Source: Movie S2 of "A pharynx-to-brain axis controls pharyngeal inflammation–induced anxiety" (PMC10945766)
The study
The authors inject Complete Freund's Adjuvant (CFA) into the pharyngeal mucosa of mice to model pharyngitis, with saline as control. They trace, record and manipulate neurons to ask whether and how signals from the pharynx reach the brain and relate to anxiety-like behaviour.

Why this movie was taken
It samples the activity of glutamatergic neurons in one brain region, the ventral bed nucleus of the stria terminalis (vBNST). VgluT2-Cre mice, which express Cre in glutamatergic neurons, received a Cre-dependent virus (AAV-DIO-GCaMP6m) in the vBNST. GCaMP6m is a calcium sensor that brightens when calcium rises, a proxy for neuronal activity. A 0.5 mm diameter GRIN lens above the vBNST allowed microendoscopic imaging at single-neuron resolution in freely moving mice. Greyscale; left panel, saline mouse; right panel, CFA mouse. The panels are different animals, so cell positions do not correspond. No clock or scale bar is shown; frame interval and playback speed are not stated.

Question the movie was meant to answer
Does spontaneous calcium activity of vBNST glutamatergic neurons differ between saline and CFA mice, and if so, how?

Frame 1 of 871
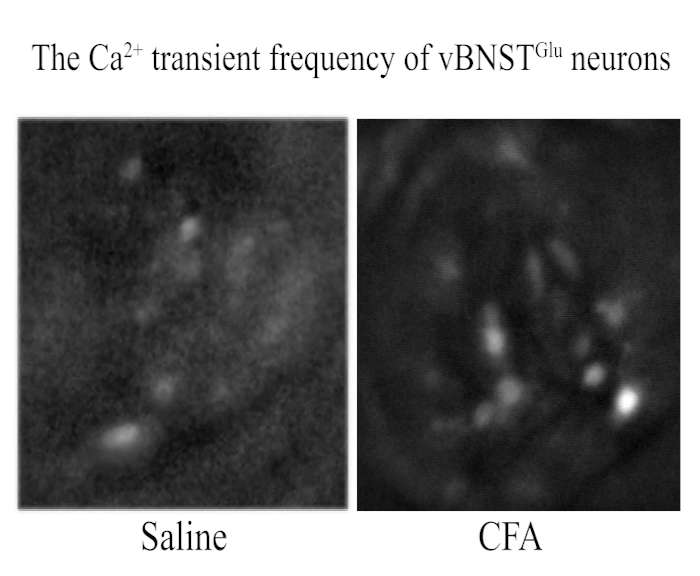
The neurons filmed here are glutamatergic cells of the vBNST, a small nucleus of the extended amygdala. In other work, the BNST integrates visceral and stress-related input and influences hypothalamic and midbrain targets involved in arousal and anxiety-like behaviour. When such a neuron fires, voltage-gated channels (and NMDA receptors during synaptic drive) admit calcium. GCaMP6m binds it and brightens, then fades over roughly a second or more as pumps and exchangers clear the calcium, so each transient usually reports a burst rather than a single spike. The experiment asks whether an inflamed pharynx, whose sensory signals could reach this nucleus through brainstem relays, changes how often these cells become active.

At this moment both animals have a mixture of bright and dim cells. In the saline mouse, one elongated soma and one smaller one stand out from a few faint cells and diffuse haze, probably out-of-focus somata and neuropil. In the CFA mouse, about ten somata can be made out, one intensely bright and several intermediate. The brightest cells may be in mid-transient, but high sensor expression or sharper focus would look the same. A single frame therefore cannot show transient frequency, and the apparent CFA excess is not yet evidence of greater activity; that requires each cell's rises and falls from its own baseline.

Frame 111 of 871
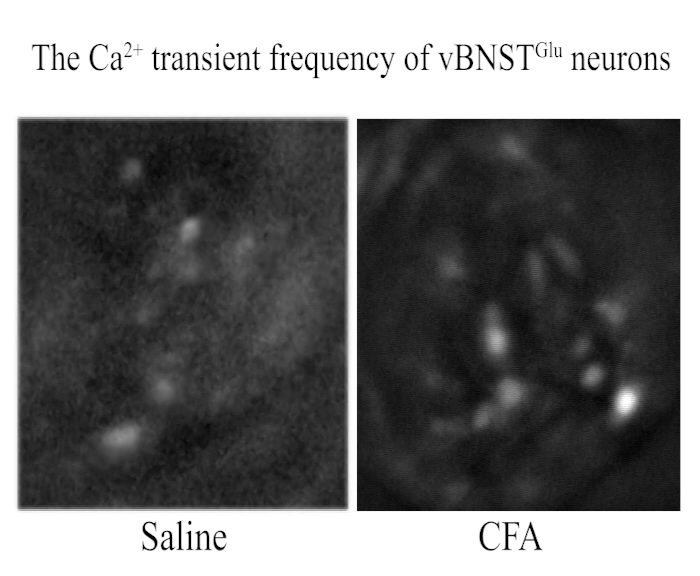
No vBNST glutamatergic neuron in either animal shows a clear calcium transient over this stretch. The same somata stay visible at nearly the same relative brightness, including the elongated and smaller bright cells in the saline mouse and the intensely bright cell in the CFA mouse. One round soma beside that brightest CFA cell looks slightly dimmer by the end, perhaps calcium clearing after earlier activity, but the drop is too small to separate from focus or motion effects.

This persistence weakens the earlier suggestion that the brightest cells were in mid-transient: a single burst should have begun to decay, unless playback is very slow. Their brightness more likely reflects high GCaMP6m content, sharp focus or steadily raised calcium from tonic firing, which raw fluorescence cannot distinguish. Brief transients may also have fallen between the sampled moments. So far, the CFA mouse has more distinct cells in view, but no demonstrated difference in transient frequency.

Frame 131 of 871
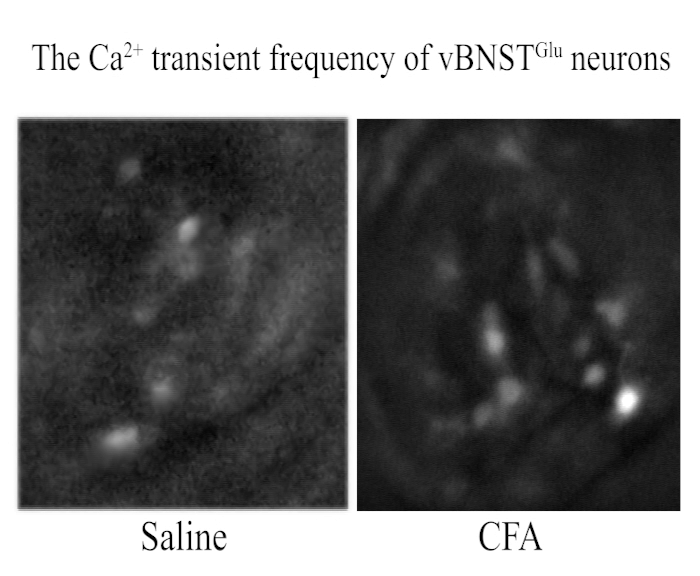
The vBNST glutamatergic neurons in both mice still show no clear calcium transient. In the saline mouse, several somata and the diffuse signal beside them become slightly better defined together. Shared sharpening of this kind fits a small focal shift as the animal moves better than a burst, which should lift one cell well above its neighbours. One faint saline soma now looks ring-like, perhaps because GCaMP6m is largely kept out of the nucleus, though the contrast is too weak to be sure.

In the CFA mouse, the brightest neuron stays intense and looks marginally larger, while the elongated cell nearer the centre is slightly dimmer; neither change has the clear rise and decay of a transient. A thin line that comes and goes above the brightest soma is probably a neurite drifting through focus. That cell's lasting brightness still fits high sensor content or tonic firing, and if it is near saturation, further calcium rises could be hidden. The interval shows no difference in event frequency between the animals.

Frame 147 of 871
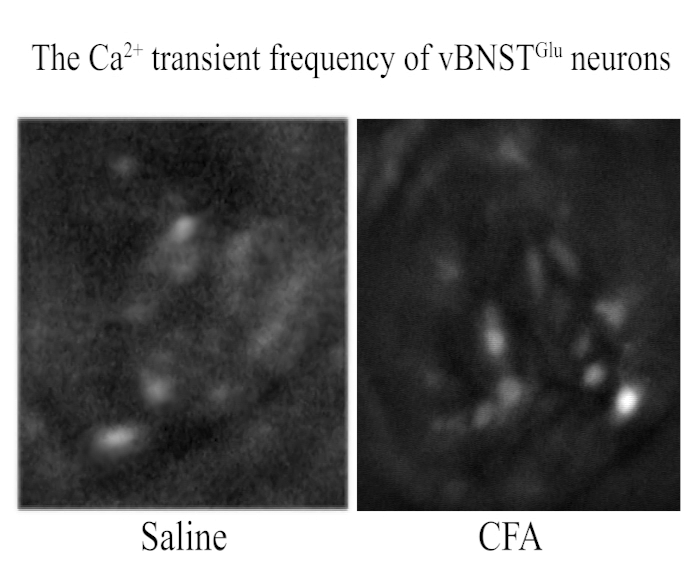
The vBNST glutamatergic neurons show no completed calcium transient in either mouse, but one weak saline cell near the border beside the elongated soma begins to emerge. It roughly doubles from a barely visible level while the elongated and lower compact somata change little. The whole saline field slides towards that border by about a fifth of a soma's width, so the movement cannot have uncovered the cell; a local tilt or the start of calcium entry could have. A faint central soma blurs into the background, while a weak one beside the lower compact soma comes and goes. The compact soma looks a little fuller, but it lacks the sharp rise and slower decay expected of a GCaMP6m-reported burst. The ring-like soma noted earlier gets no clearer, so nuclear exclusion of the sensor remains only a guess.

In the CFA mouse, the brightest neuron and its neighbours hold nearly constant brightness. Quiet cells, or steady firing with little net change in calcium, would both look like this. The saline field moves more than the CFA field here, so flicker in its dim cells could be mistaken for activity; this stretch still shows no group difference in event frequency.

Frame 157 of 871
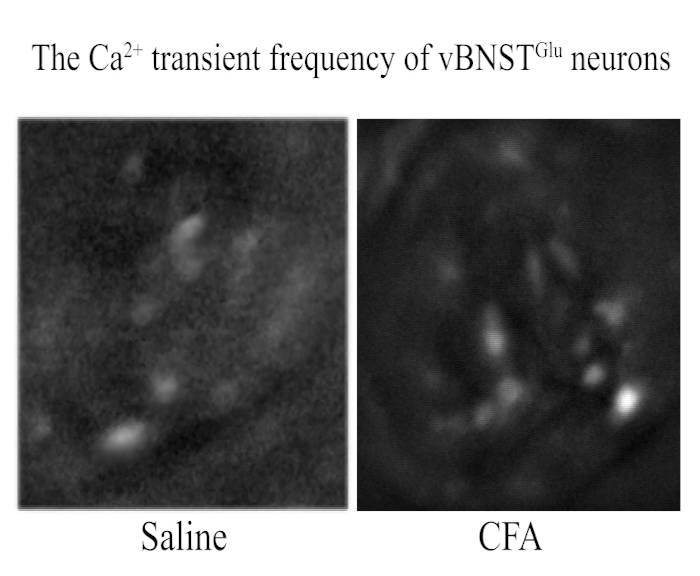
The weak saline vBNST glutamatergic neuron near the border keeps brightening, probably an early calcium rise, while the tissue around it slides back after its sideways shift. The cell gains by roughly a third while the elongated soma hardly changes. It lies well over one shift's width inside the field and had begun to appear before this return movement, so simple uncovering does not explain it; a small tilt still could. The faint central soma that had blurred away returns as a small round body, while the weak cell beside the lower compact soma blurs and the diffuse band of signal softens. These gains and losses do coincide with the shared displacement and suggest a change of depth, though a slight fall in neuropil calcium could add to the band's fading. The upper bright soma now seems to run into its dimmer neighbour, more likely through overlap or blur than joint firing.

The lower compact soma does not keep brightening, so its earlier fullness was probably also focus. The CFA neurons hold their relative brightness. One saline cell is rising, but no completed event yet separates the animals.

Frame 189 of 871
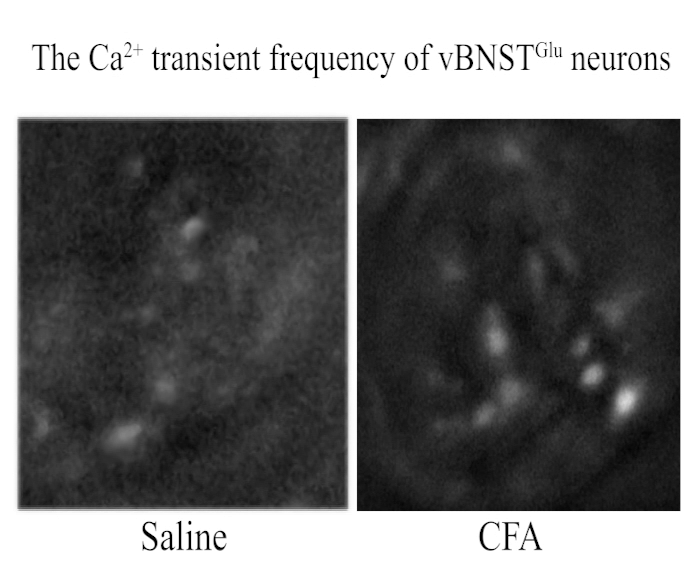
A vBNST glutamatergic neuron near the edge of the saline field now gives the best candidate so far for a calcium transient. It nearly doubles again to a peak about two thirds of the way through, reaching several times its level at the start of the movie, while the elongated soma stays level and the sideways shift is already over. A run of firing that admits calcium would produce so selective a rise. It then fades sharply, but the elongated, compact and upper somata drop in the same few frames, the elongated one by about a third. Most of that fall is therefore a shared loss of focus; relative to its neighbour, the cell has only begun to decline.

In the CFA mouse, the small soma above the round one brightens gradually, by close to half, and the round soma rises by about a quarter, perhaps the start of joint activity. The brightest cell drops by about a quarter in a sudden step early on, and the dim cell above it softens, so the field has probably tilted. Refocusing alone should not lift two cells slowly after such a step, but a local depth change remains possible. One unfinished event in each animal cannot establish a difference in frequency.

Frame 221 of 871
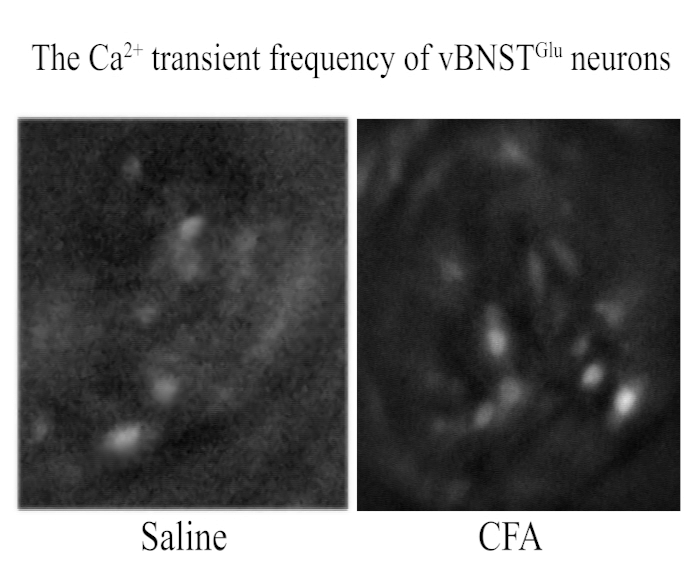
A small vBNST glutamatergic neuron in the CFA mouse now gives that animal its best candidate for a completed calcium transient. The soma above the round cell, which had been brightening, peaks early and then fades gradually to a faint body, as expected when calcium is cleared after a burst. The round soma and the brightest neuron change much less, which weakens both the focus explanation and my suggestion of joint activity.

In the saline mouse, the elongated soma, the lower compact soma, the faint central cell and the diffuse band lose up to about half their signal and then recover together within a few frames, late in the interval. Each returns to about its level before the dip, so tissue leaving and re-entering focus explains the change without any added firing. The edge cell partly recovers with them, confirming that much of its earlier drop was focus. Its recovery falls well short of its peak, however, while its neighbours' is complete; that shortfall is the part best explained by calcium clearance. There is now one candidate event per animal, and no demonstrated frequency difference.

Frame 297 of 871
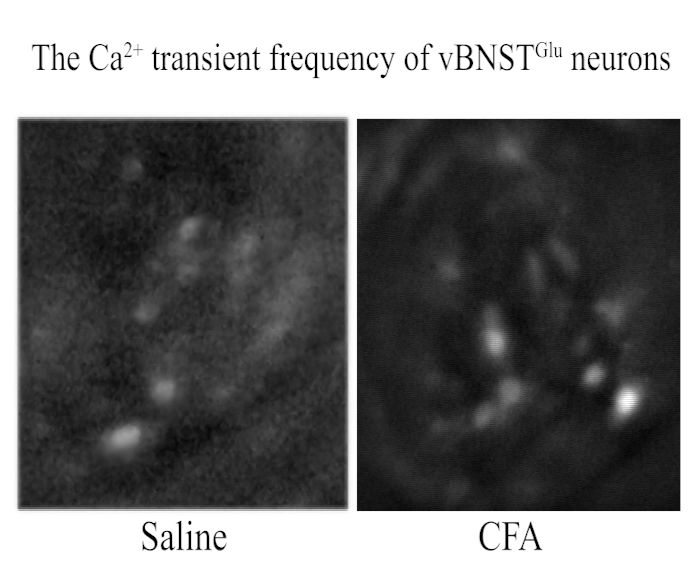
The vBNST glutamatergic neurons mostly settle in this interval, with calcium falling in a few cells and no clear new transient in either mouse. In the CFA animal, the small soma above the round one sinks by about a third more, to a faint body, while the brightest neuron regains some intensity. That opposite behaviour fits calcium being cleared after activity better than bleaching or a shared loss of focus. The round soma dims early and then fluctuates, with a brighter moment at the end when the brightest neuron also sharpens. Slow clearance from the round soma remains possible, but its changes are too mixed to show that the two cells were active together.

In the saline animal, the edge cell fades almost into the background while the elongated soma stays bright, extending a gradual decline that fits calcium clearance. The upper bright soma also dims late, though the elongated and lower compact somata hold steady. Its calcium may be falling, but the faint central soma becomes slightly clearer as it dims, so a small tilt remains possible. These declines add no clear new events, and event frequency remains indistinguishable between the animals.

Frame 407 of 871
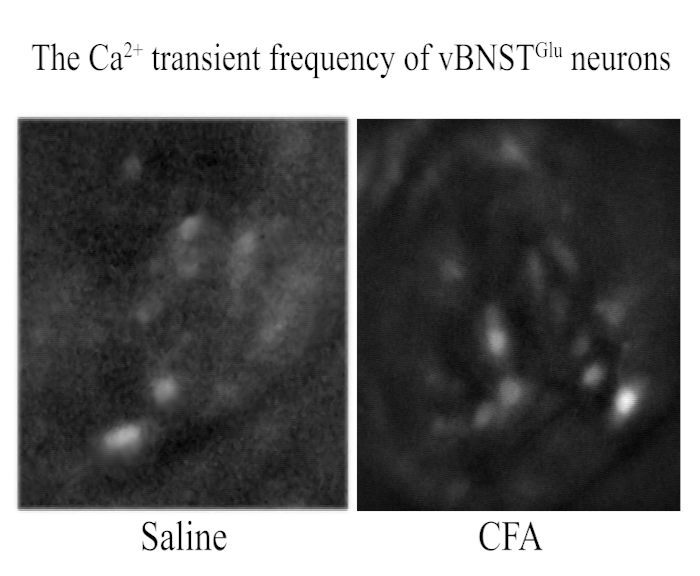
The vBNST glutamatergic neurons stay quiet through this longer stretch, and no cell in either mouse shows the quick rise and slower fade of a clear calcium transient. In the saline animal, the elongated and lower compact somata creep up together by roughly an eighth, and the dim cell to one side of the upper bright soma also gains. So slow and shared a drift fits a gradual change of depth better than bursts, although a slow rise in tonic firing would look similar. The upper bright soma recovers early and then fades again, which makes a small tilt the likelier cause of its earlier dimming. The faint central soma loses definition gradually, and no burst was seen before it. The edge cell sinks further towards the background, probably finishing its clearance.

In the CFA mouse, the round soma is slightly dimmer and the small one above it stays faint. Both probably sit near baseline, with no renewed activity. The brightest neuron remains intense, again consistent with high sensor content or tonic firing. Events appear sparse in both animals, although brief ones could have been missed, and no frequency difference has emerged.

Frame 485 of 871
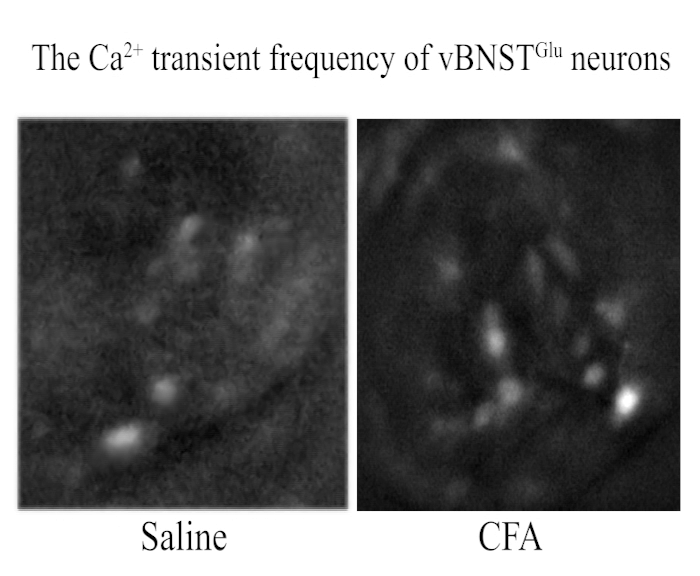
The vBNST glutamatergic neurons remain quiet, with no clear calcium transient in either mouse. In the saline animal, the elongated and lower compact somata stay nearly constant, so neither shows net calcium entry beyond its baseline. The largest change is in the soma beside the upper bright one, which gains by about a fifth, mostly in the second half, without a burst-like onset; the weak cell beside the compact soma strengthens at about the same time. The upper bright soma and the lower part of the diffuse band soften late. Gains in some cells beside losses in others fit tissue tilting through focus better than bursts, though slow calcium entry in the side soma cannot be excluded. The faint central soma varies in definition instead of continuing to fade.

In the CFA mouse, the round soma and the small one above it show no renewed rise. The brightest neuron looks slightly fuller at the end, but the dim cell above it and the thin neurite-like line also become clearer, so a slight focal change is likelier than a new burst. Neither animal adds an event to the frequency comparison.

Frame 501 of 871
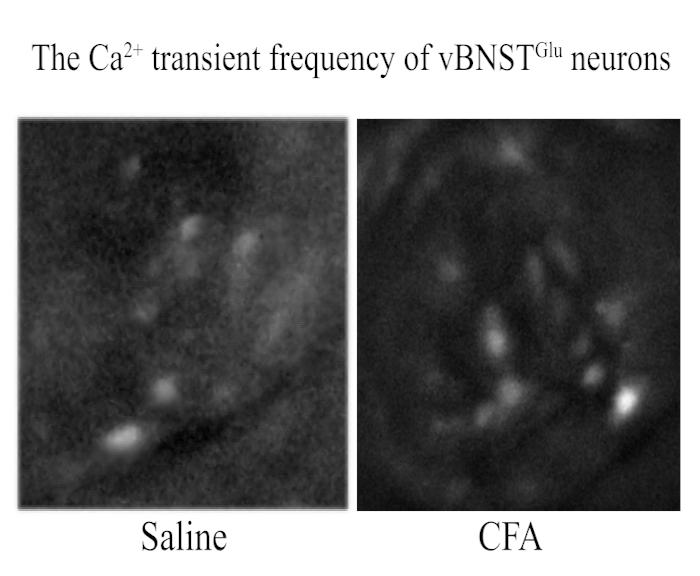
The vBNST glutamatergic neurons stay quiet over this short interval, with no clear calcium transient in either mouse. In the saline animal, the upper bright soma regains a slightly crisper outline and the diffuse band beside it varies in definition, while the elongated and lower compact somata weaken only slightly. The field holds almost still sideways, within a few per cent of a soma's width, so these changes probably come from small shifts in depth; a weak change in neuropil calcium within the band cannot be excluded. The upper soma's brightness hardly changes as its outline sharpens, which supports the earlier view that its softening was a focal effect.

In the CFA mouse, the brightest neuron, the round soma, the slender cells and the lower cluster all end roughly a tenth fainter. A shared loss of this kind points to a slight focal change rather than many cells clearing calcium at once, especially as no rise preceded it. The brightest neuron remains intense, and the frequency comparison gains no event.

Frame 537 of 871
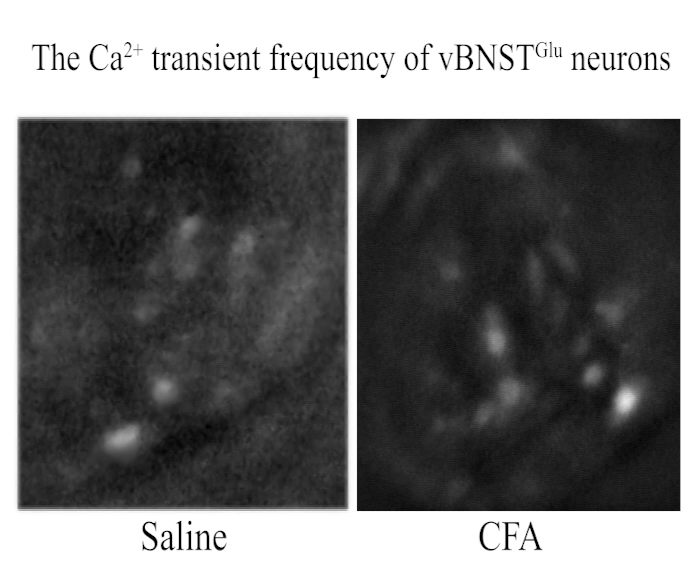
The vBNST glutamatergic neurons stay quiet in both mice, with no clear calcium transient. In the saline animal, the upper bright soma dims slightly toward the end and the elongated soma looks a little weaker, while the lower compact soma holds steady. The faint central soma blurs and then returns, and the diffuse band loses some definition. With no preceding rise and such small, mixed changes, a slight tilt of the tissue is likelier than calcium clearance after bursts, though a modest fall in the upper soma's calcium cannot be excluded. The soma beside it ends with a hint of a ring, possibly from nuclear exclusion of GCaMP6m, but this is close to the noise.

In the CFA mouse, the brightest neuron, the round soma and the slender pair keep nearly the same relative brightness. The slight joint fading noted last time does not develop into a selective decline, which supports a focal cause. The frequency comparison is unchanged.

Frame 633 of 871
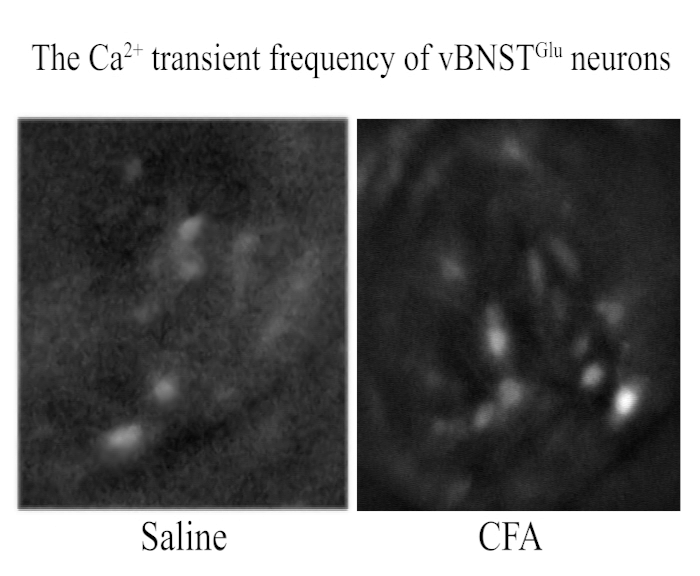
The vBNST glutamatergic neurons remain mostly quiet, with no clear calcium transient in either mouse. In the saline animal, the upper bright soma regains brightness gradually, and the dimmer cell just below it condenses into a small round body at the end. Meanwhile the soma to their side becomes diffuse, the elongated and lower compact somata weaken slightly, and the band loses signal. Gains in some cells alongside losses in others fit a tilt that brings different depths into focus. A modest calcium rise in the upper pair is possible, but it lacks a burst-like onset. The side soma's hint of a ring does not persist, so it was probably noise rather than nuclear exclusion of GCaMP6m.

In the CFA mouse, the round soma, the small one above it and several cells in the lower cluster become better defined together late on. Common synaptic drive could do this, but the sharpening extends to most cells and is slight, favouring focus. The frequency comparison gains no event.

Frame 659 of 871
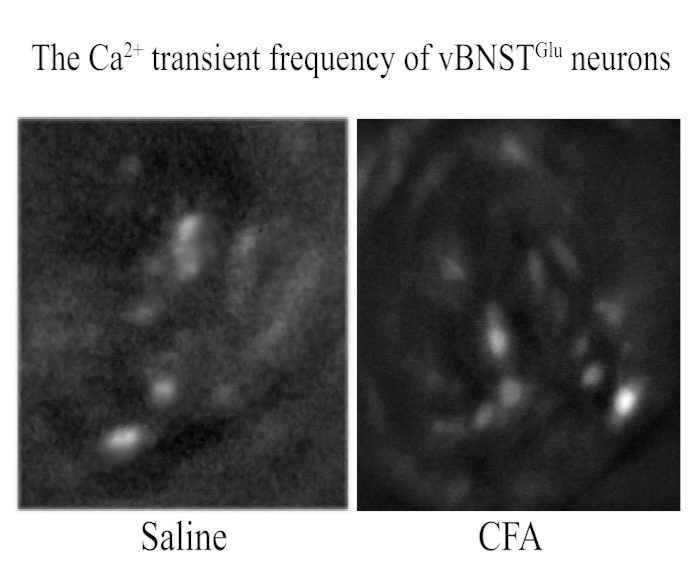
The saline vBNST glutamatergic neurons dip slightly together and then brighten together, most steeply at the end, a pattern that fits refocusing better than separate calcium transients. The upper bright soma and the cell just below it gain most and run into one another, but the elongated soma, the faint central soma, the weak cell beside the compact soma and the diffuse band all strengthen too. The elongated soma also becomes crisper and the compact one tighter, which calcium entry alone would not explain. Common excitatory drive could still contribute, particularly in the upper pair, whose gain stands out and is unfinished; a slow decay while its neighbours stay sharp would support a real burst.

In the CFA mouse, the round soma and the small one above it weaken slightly, undoing part of their late sharpening, while the brightest neuron stays intense. That reversal supports a focal cause. No clear transient is added in either animal.

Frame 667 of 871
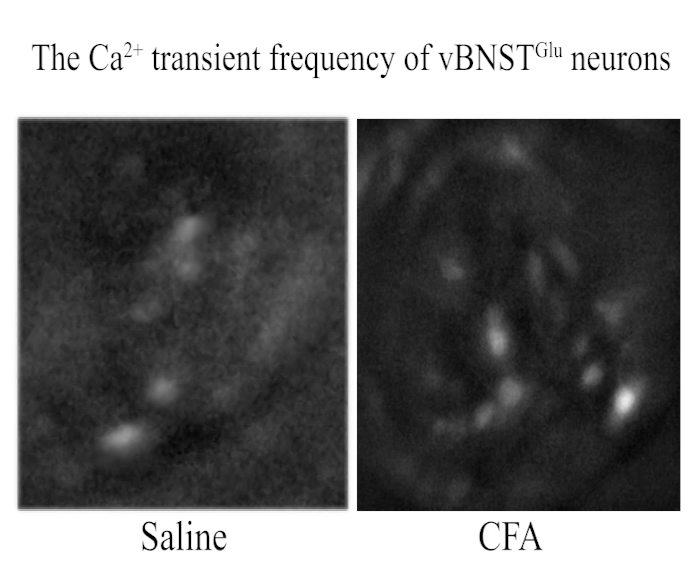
The saline vBNST glutamatergic neurons lose signal together, and abruptly, which points to tissue slipping back out of focus more than to calcium being cleared after a burst. The upper bright soma and the cell just below it hold briefly, then drop sharply and dim a little further, so the two cells separate again. Each loses about a fifth, and the elongated and compact somata lose nearly as much over the same few frames; the faint central soma and diffuse band also weaken. The test set in the last note, a slow decay while neighbours stay sharp, therefore cannot be applied, because the neighbours did not stay sharp. The pair also keeps much of its gain relative to those neighbours, so a calcium rise beneath the focal change remains possible. The fall itself is much quicker than the gradual fade of the small CFA cell's candidate transient.

In the CFA mouse, the brightest neuron, the round soma and the lower cluster hold nearly steady, so neither animal adds a clear transient.

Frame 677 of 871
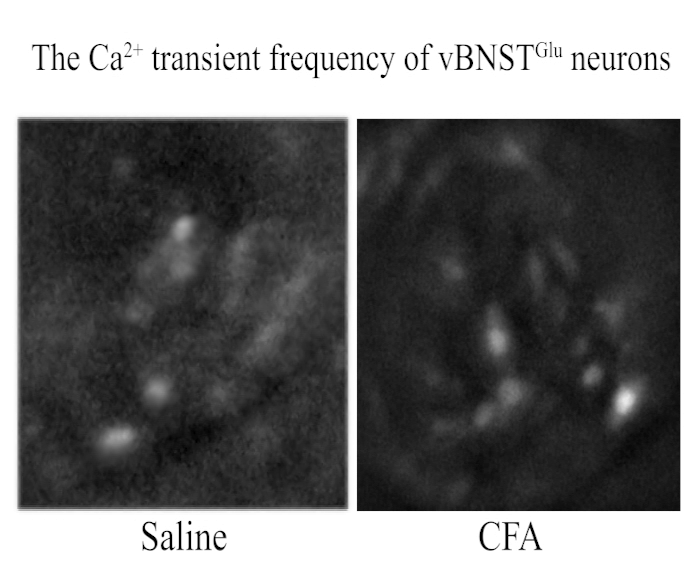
The saline vBNST glutamatergic neurons come back into definition as the tissue shifts beneath the lens, but the upper bright soma gains far more than the rest. It becomes smaller, sharper and more than a quarter brighter almost at once, then holds, while the elongated soma barely changes and the compact one gains about a tenth. All three drift the same way, mostly early on. The diffuse band separates into two streaks, probably GCaMP6m-filled processes or out-of-focus cells at slightly different depths.

Meanwhile the upper soma's lower partner loses its round core and spreads into a broad haze, and the faint central soma smears before re-forming as a small body. Sharpening in some cells alongside blurring in others fits a tilt better than shared firing, and an equally large sideways shift earlier in the movie also brightened the upper soma. Added calcium in that soma is still possible, because its gain is so unequal; if real, it should decay slowly after the tissue returns.

In the CFA mouse, the brightest neuron, round soma and lower cluster stay nearly constant, so the frequency comparison gains no event.

